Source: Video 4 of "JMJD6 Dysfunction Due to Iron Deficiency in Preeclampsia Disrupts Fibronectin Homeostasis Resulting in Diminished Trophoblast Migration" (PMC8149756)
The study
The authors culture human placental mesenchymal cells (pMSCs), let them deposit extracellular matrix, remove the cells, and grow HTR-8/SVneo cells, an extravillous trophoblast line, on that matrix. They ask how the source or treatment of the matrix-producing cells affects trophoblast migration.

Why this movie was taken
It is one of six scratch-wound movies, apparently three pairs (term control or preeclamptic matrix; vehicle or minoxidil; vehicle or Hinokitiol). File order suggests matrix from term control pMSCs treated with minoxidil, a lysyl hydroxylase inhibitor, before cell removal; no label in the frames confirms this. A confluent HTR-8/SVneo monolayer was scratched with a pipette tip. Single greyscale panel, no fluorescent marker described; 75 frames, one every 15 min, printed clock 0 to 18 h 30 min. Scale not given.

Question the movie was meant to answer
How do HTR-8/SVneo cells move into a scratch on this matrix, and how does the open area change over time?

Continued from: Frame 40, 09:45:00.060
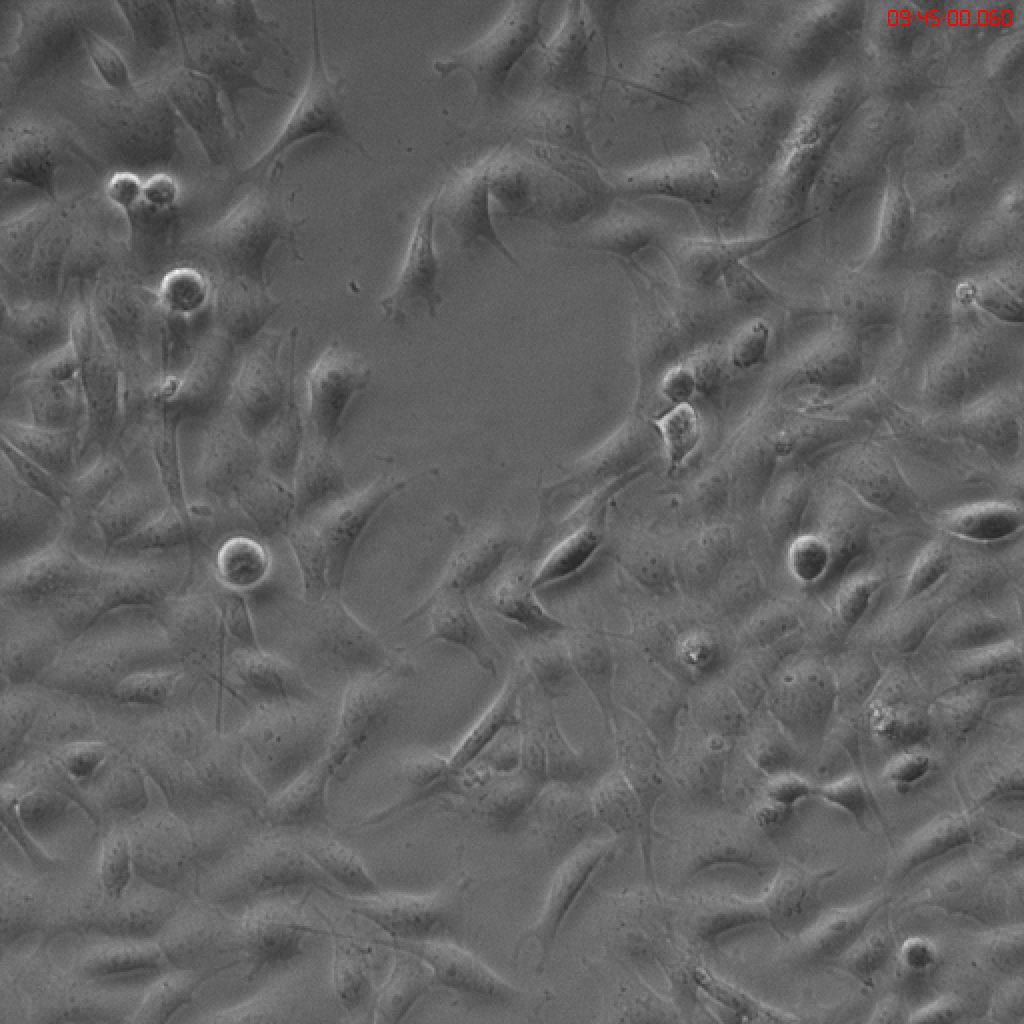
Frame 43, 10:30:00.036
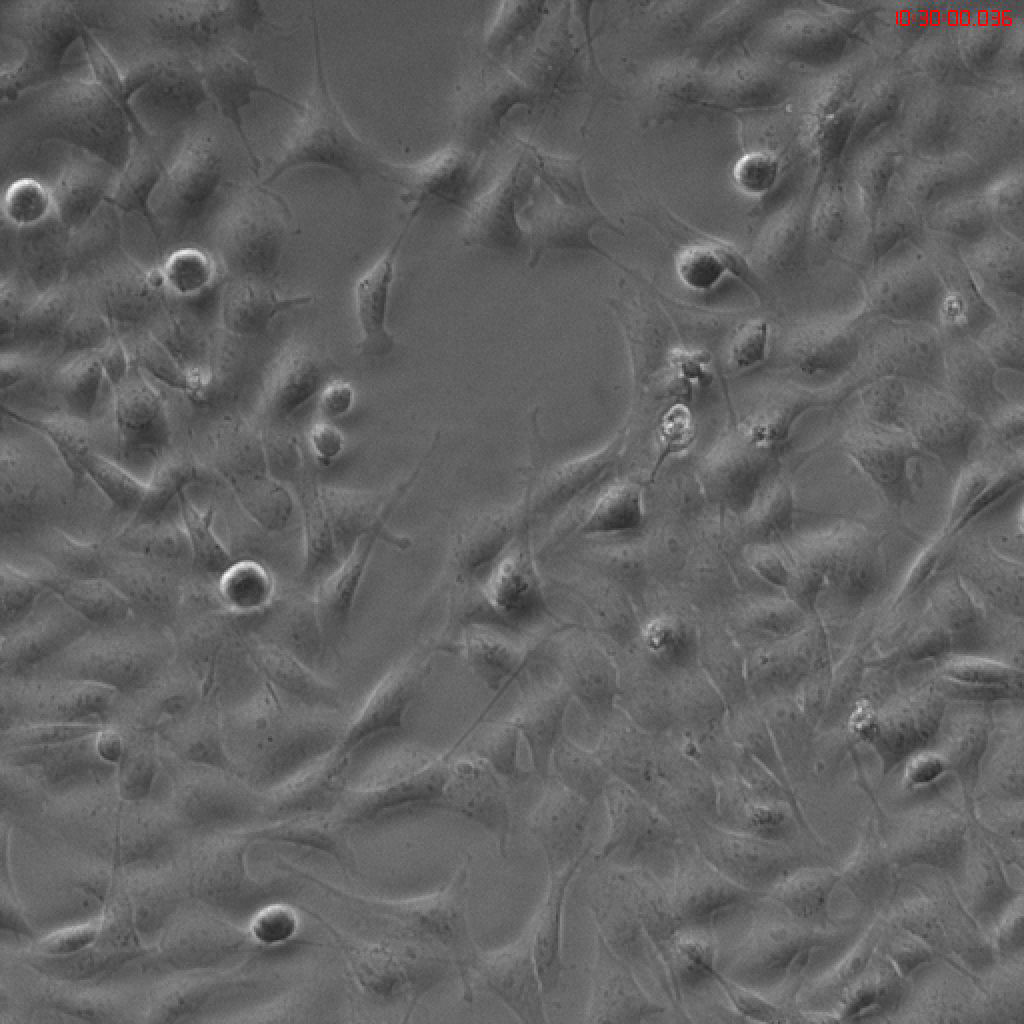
The sheets join a second time, but the remaining opening closes slowly, leaving roughly 10–15% of the field bare. Within about half an hour, the upper left-margin spindle cell spreads and meets the group behind the upper right leader, separating the top of the wound from the central opening. The leader moves farther toward the left sheet on a thinning rear tether, so traction still outpaces its followers. Below, the formerly detached spindle cell links to the lower left margin, probably letting tension pass across the pocket.

The left-margin teardrop cell that I expected to divide instead stays round without splitting for the whole interval. A different left-margin cell, higher along the edge, draws in, rounds and splits along the wound edge within about 45 minutes, which is the pace of an ordinary mitosis here. The upper left daughters respread, and a right-sheet cell divides. Two cells behind the upper right front round within 15 minutes, probably entering mitosis, as a bare patch opens beside them.

The blebbing right-margin cell becomes compact and vesiculated, strengthening the case for death. Two left-sheet cells are now round and undivided, the former teardrop cell and the longer-lasting one, which has a small bleb or fragment beside it; arrest or poor adhesion remains possible.

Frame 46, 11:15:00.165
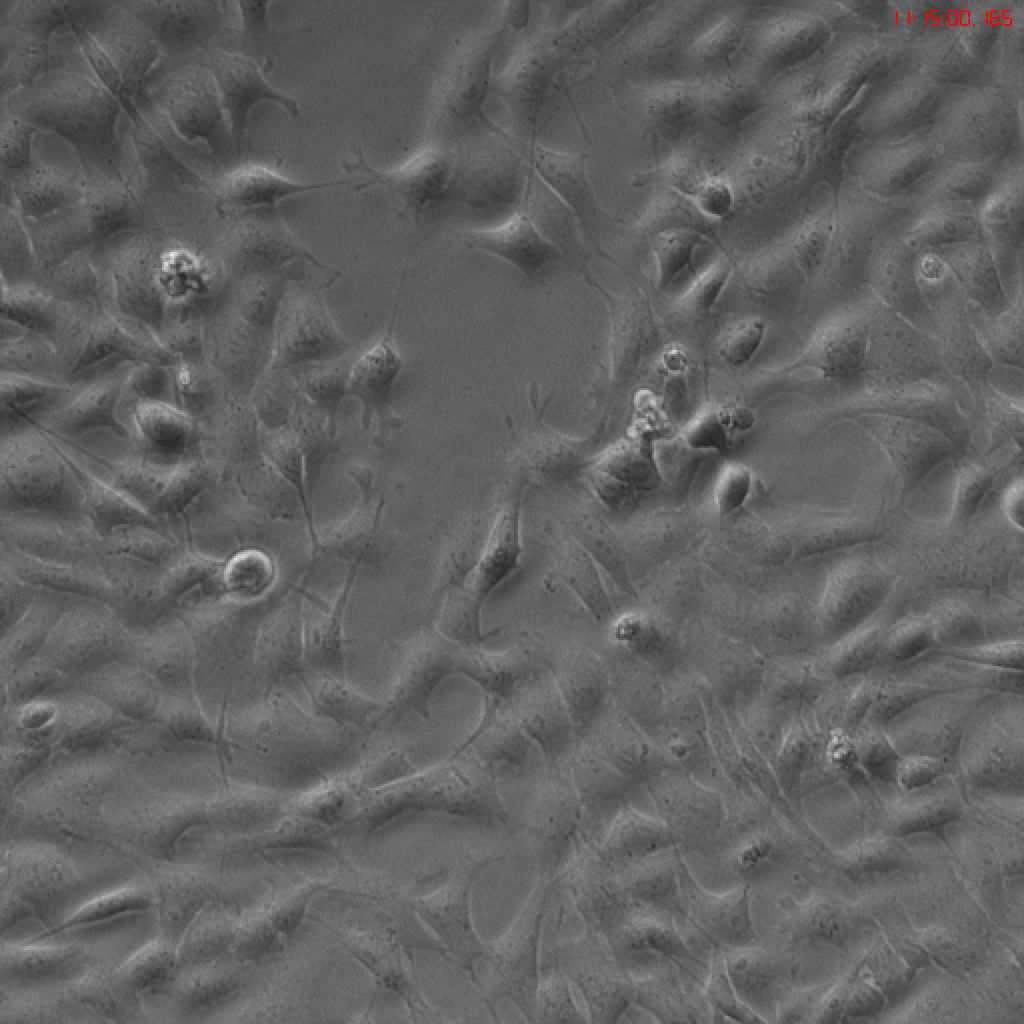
The leader trophoblast crosses the central opening and joins the left sheet, but closure elsewhere is slow, leaving roughly 10% of the field bare. The leader shortens and meets a respreading daughter of the left-margin mitosis, leaving only a faint thread toward its former followers, so its rear has probably nearly released. The upper bridge weakens: its left-hand cell draws back until only a thin process spans the strip, so contact under tension does not guarantee closure. Farther down, the enclosed pocket shrinks.

The two cells that rounded behind the upper right front were mitotic. Both split within half an hour and begin respreading, partly refilling the bare patch. Two left-sheet cells also divide and flatten, and a newly rounded right-sheet cell probably splits.

The long-rounded left-sheet cell with the bleb now breaks into a granular, blebbed cluster, favouring apoptosis, perhaps after failed mitosis. The right-margin vesiculated cell fragments similarly. The other long-rounded left-sheet cell remains intact and undivided.

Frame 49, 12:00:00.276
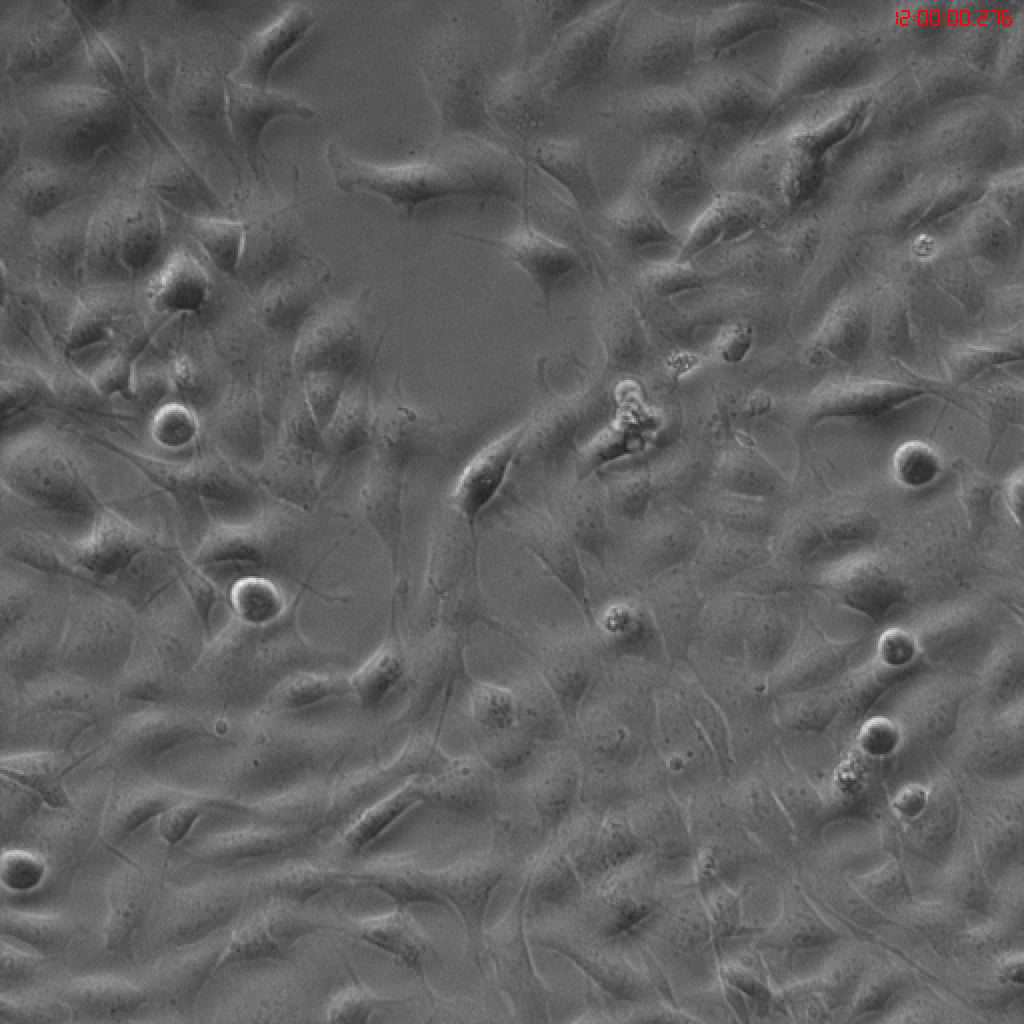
The trophoblasts close the wound mainly from its lower end, leaving roughly 8% of the field bare. After joining the left sheet, the former leader flattens and its neighbours spread forward, while the spindle cell opposite moves up and links into the right margin. The channel between the central opening and the lower pocket is now nearly shut, and the small hole beneath fills. At the upper bridge, the left-hand cell withdraws into its sheet as the right-hand cell extends a broad front toward it. Only a faint strand remains, so retraction offsets part of this advance.

Daughters behind the right front flatten within 15–30 minutes, helping cover their bare patch. At least five other cells have rounded, mostly in the right sheet, probably entering mitosis; none has visibly split.

The blebbed left-sheet cluster I took for apoptosis becomes a smoother, darker dome, so recovery is possible, unless a neighbour has moved beneath the fragments. The right-margin cluster stays vesiculated, still favouring death, and the other long-rounded left-sheet cell remains undivided.

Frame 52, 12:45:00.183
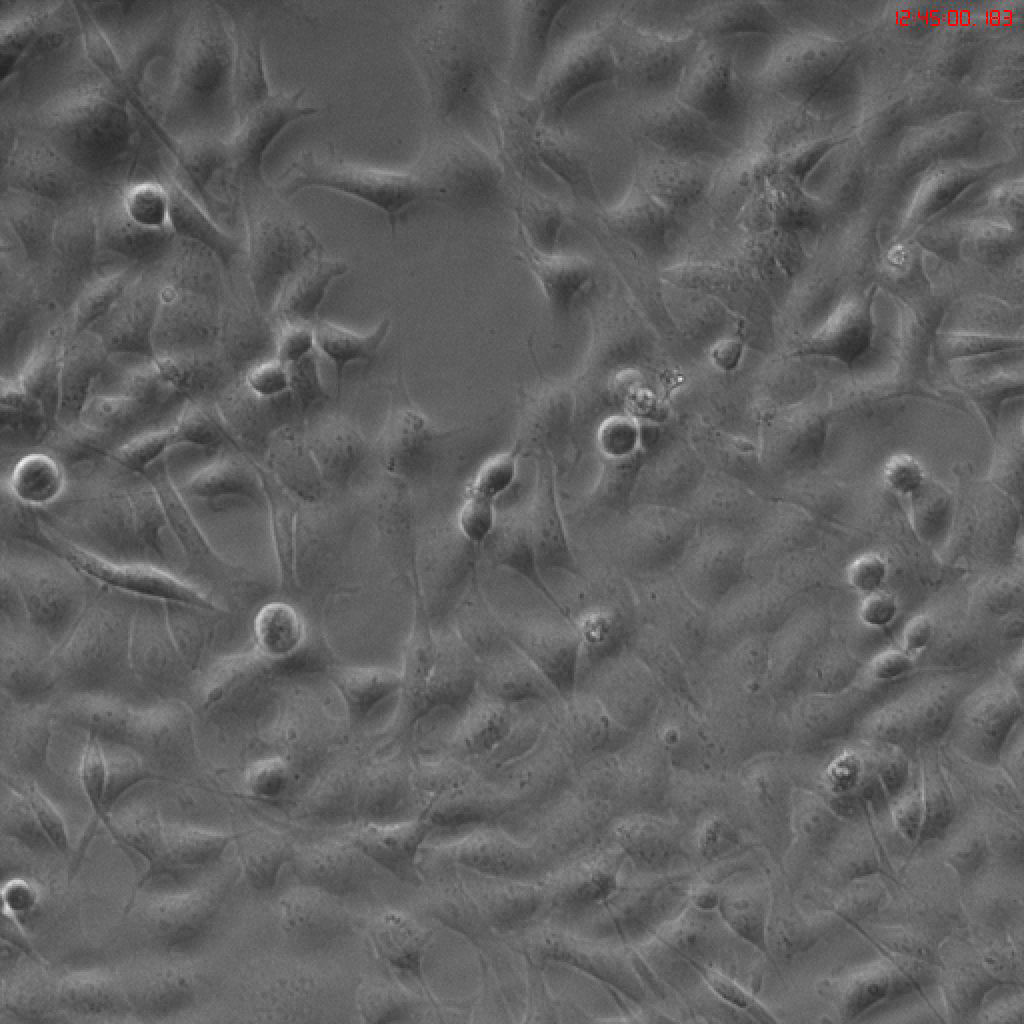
The trophoblasts now put more visible activity into division than into advance, and net closure nearly stalls at roughly 7–8% of the field bare. At least seven cells become pairs within 45 minutes: three that were already round in the right sheet and a fourth beside them, one round left-sheet cell, a left-margin cell, and the spindle-shaped cell linked to the right margin. The last two round first, so dismantled adhesions and cortical tension probably pause their migration, although the linked cell keeps thin attachments throughout. The left-sheet daughters respread within half an hour. Beside the central opening, a left-margin cell pushes a pointed front forward, and the right-hand bridge cell reaches farther left, but small bare patches open within both sheets, cancelling some gain.

The smooth left-sheet dome flattens, favouring recovery over apoptosis. A neighbour rounds beside the right-margin vesicles, probably entering mitosis, while the vesicles persist as likely apoptotic remains. The long-rounded left-sheet cell remains undivided, still consistent with arrest.

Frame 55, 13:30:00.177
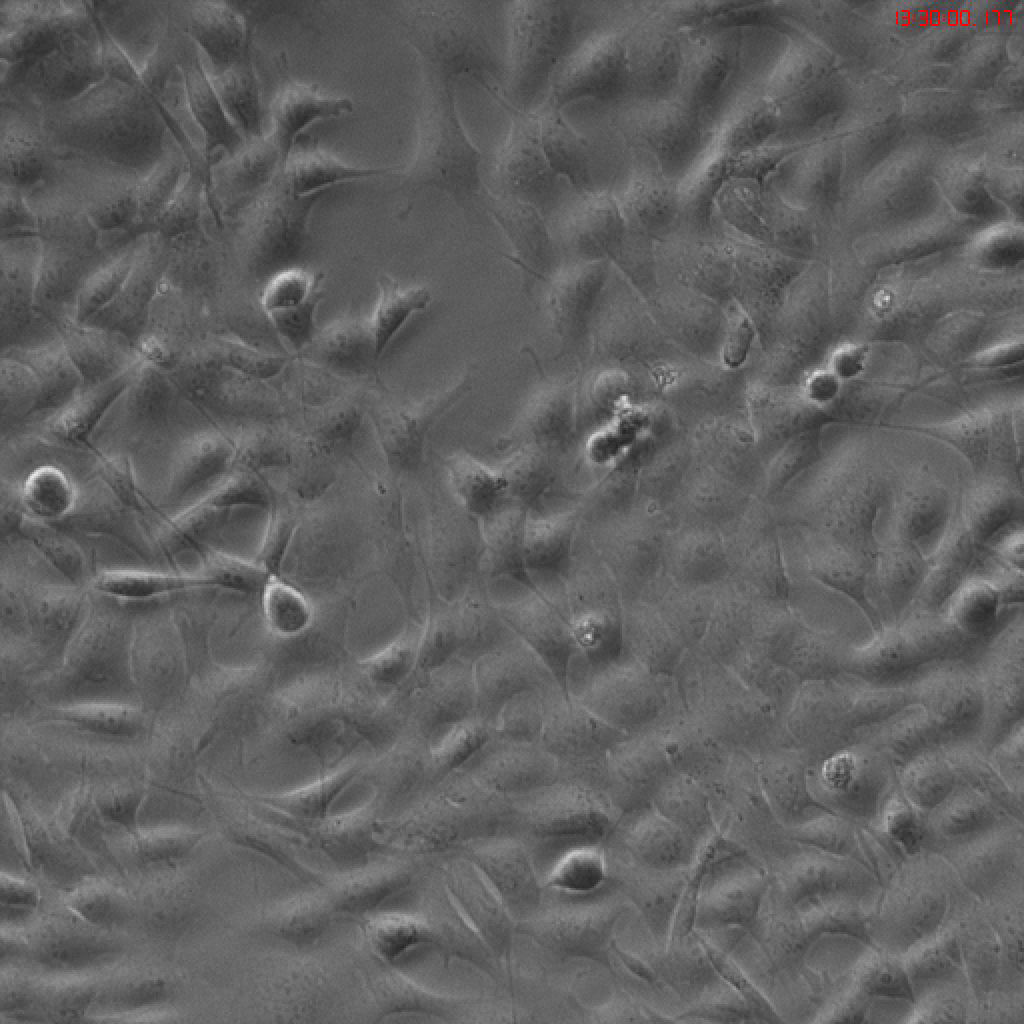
The trophoblasts resume slow closure, leaving roughly 6% of the field bare, mainly because the upper gap narrows from both sides. The right-hand bridge cell moves across and settles against the left margin, trailing a thin tail back to a right-sheet cell that spreads behind it. Traction thus carries this cell onto the opposite sheet while it keeps a tether, and the failing upper bridge is restored.

The right-sheet daughters flatten within 15–30 minutes, and the left-margin and central pairs also spread, so mitosis again pauses adhesion only briefly. An upper left cell and a lower left cell split, and an angular right-sheet cell rounds and divides within 45 minutes. The central opening gains less: a left-margin cell retracts its front and rounds, probably entering mitosis. Several right-sheet cells also round.

The round cell beside the right-margin vesicles becomes a lobed cluster, through division or fragmentation. Two round left-sheet cells remain undivided; one turns teardrop-shaped, suggesting persistent attachment.

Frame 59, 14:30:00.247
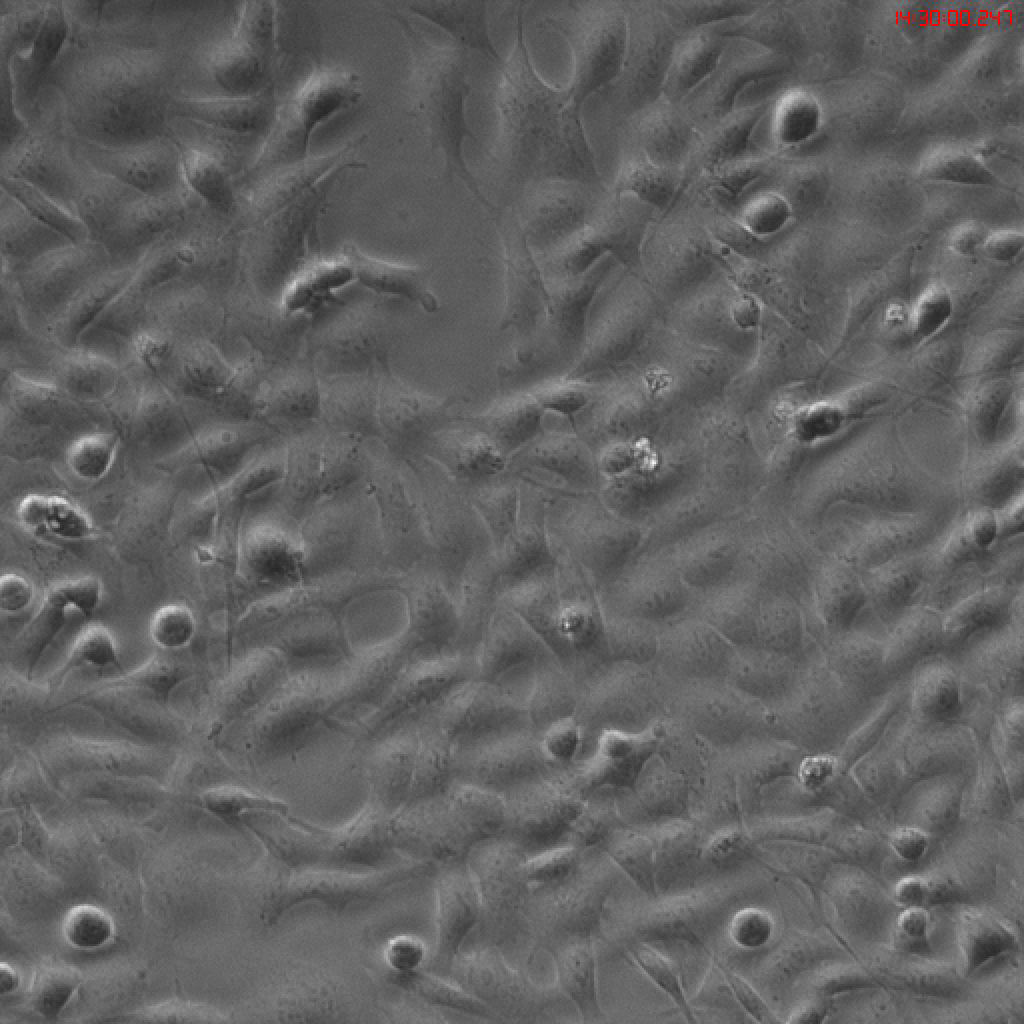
The trophoblasts close the central opening from below but lose their upper bridge again, leaving roughly 5–6% of the field bare. Right-margin cells stretch toward the left sheet and form a continuous lower front. Above, the bridge cell that had crossed to the left margin draws away from the right sheet: its tail thins to a thread within half an hour and has parted by about 14 h 15 min. Contact by a thin tether therefore gave no lasting closure, and my "restored" bridge was only temporary; tension or weak adhesion probably let it part.

The rounded left-margin cell was mitotic: it splits within about 45 minutes, and its daughters lengthen along the edge while a neighbour extends into the opening. Several sheet cells also divide, one low in the right sheet rounding, splitting and beginning to respread within about 45 minutes. Others have newly rounded.

The two persistently round left-sheet cells diverge. The teardrop, round since about 9 h 30 min, blebs within 15 minutes, then flattens without a clear split, favouring recovery. The other becomes two blebbed, vesiculated lobes, fitting abnormal late division or apoptosis. Beside the right-margin vesicles, the lobed cell largely flattens, making fragmentation less likely.

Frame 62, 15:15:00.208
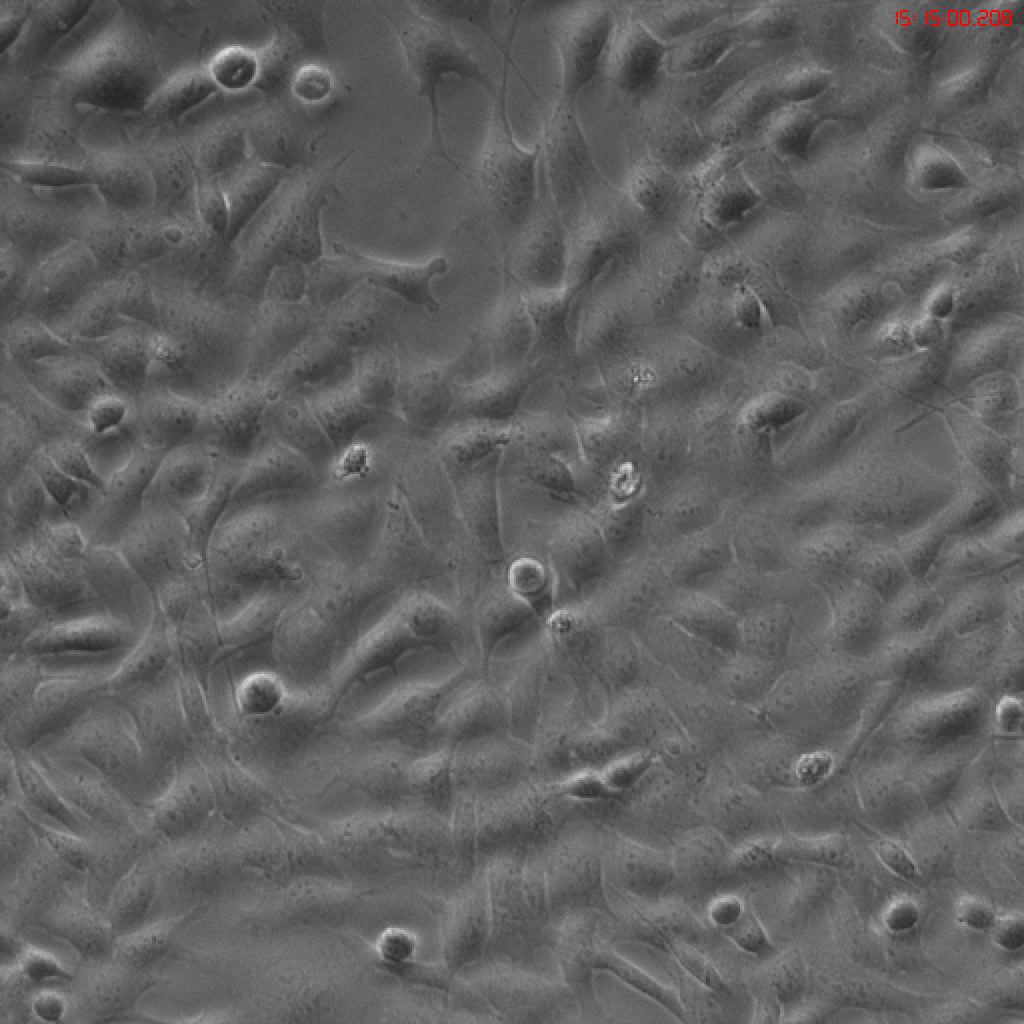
The trophoblasts divide a great deal in this interval while closure goes on slowly, leaving roughly 4–5% of the field bare. The central opening narrows from below as the right-margin front extends under it. The lower pocket fills, but a small slit opens just below it, under an arched cell in the healed strip. At the top, the right-sheet cell once joined to the bridge cell keeps a long thin process down to the right margin, while two upper left cells round within 15 minutes, probably entering mitosis, so the opening gains little there. The left-margin daughters flatten along the edge, and the neighbour that reached into the opening spreads a forked tip but barely advances.

At least six cells split across both sheets. One round left-sheet cell becomes two within 15 minutes, and its daughters stretch out by 45 minutes; an angular lower-central cell rounds, splits and begins to respread equally fast. Another cell rounds inside the healed strip, so closed wound remains proliferative.

The two-lobed, blebbed left-sheet cell flattens, making late division or recovery likelier than the apoptosis I suggested. A new granular cluster in the left sheet could be a dying cell, while the older vesiculated remains persist.

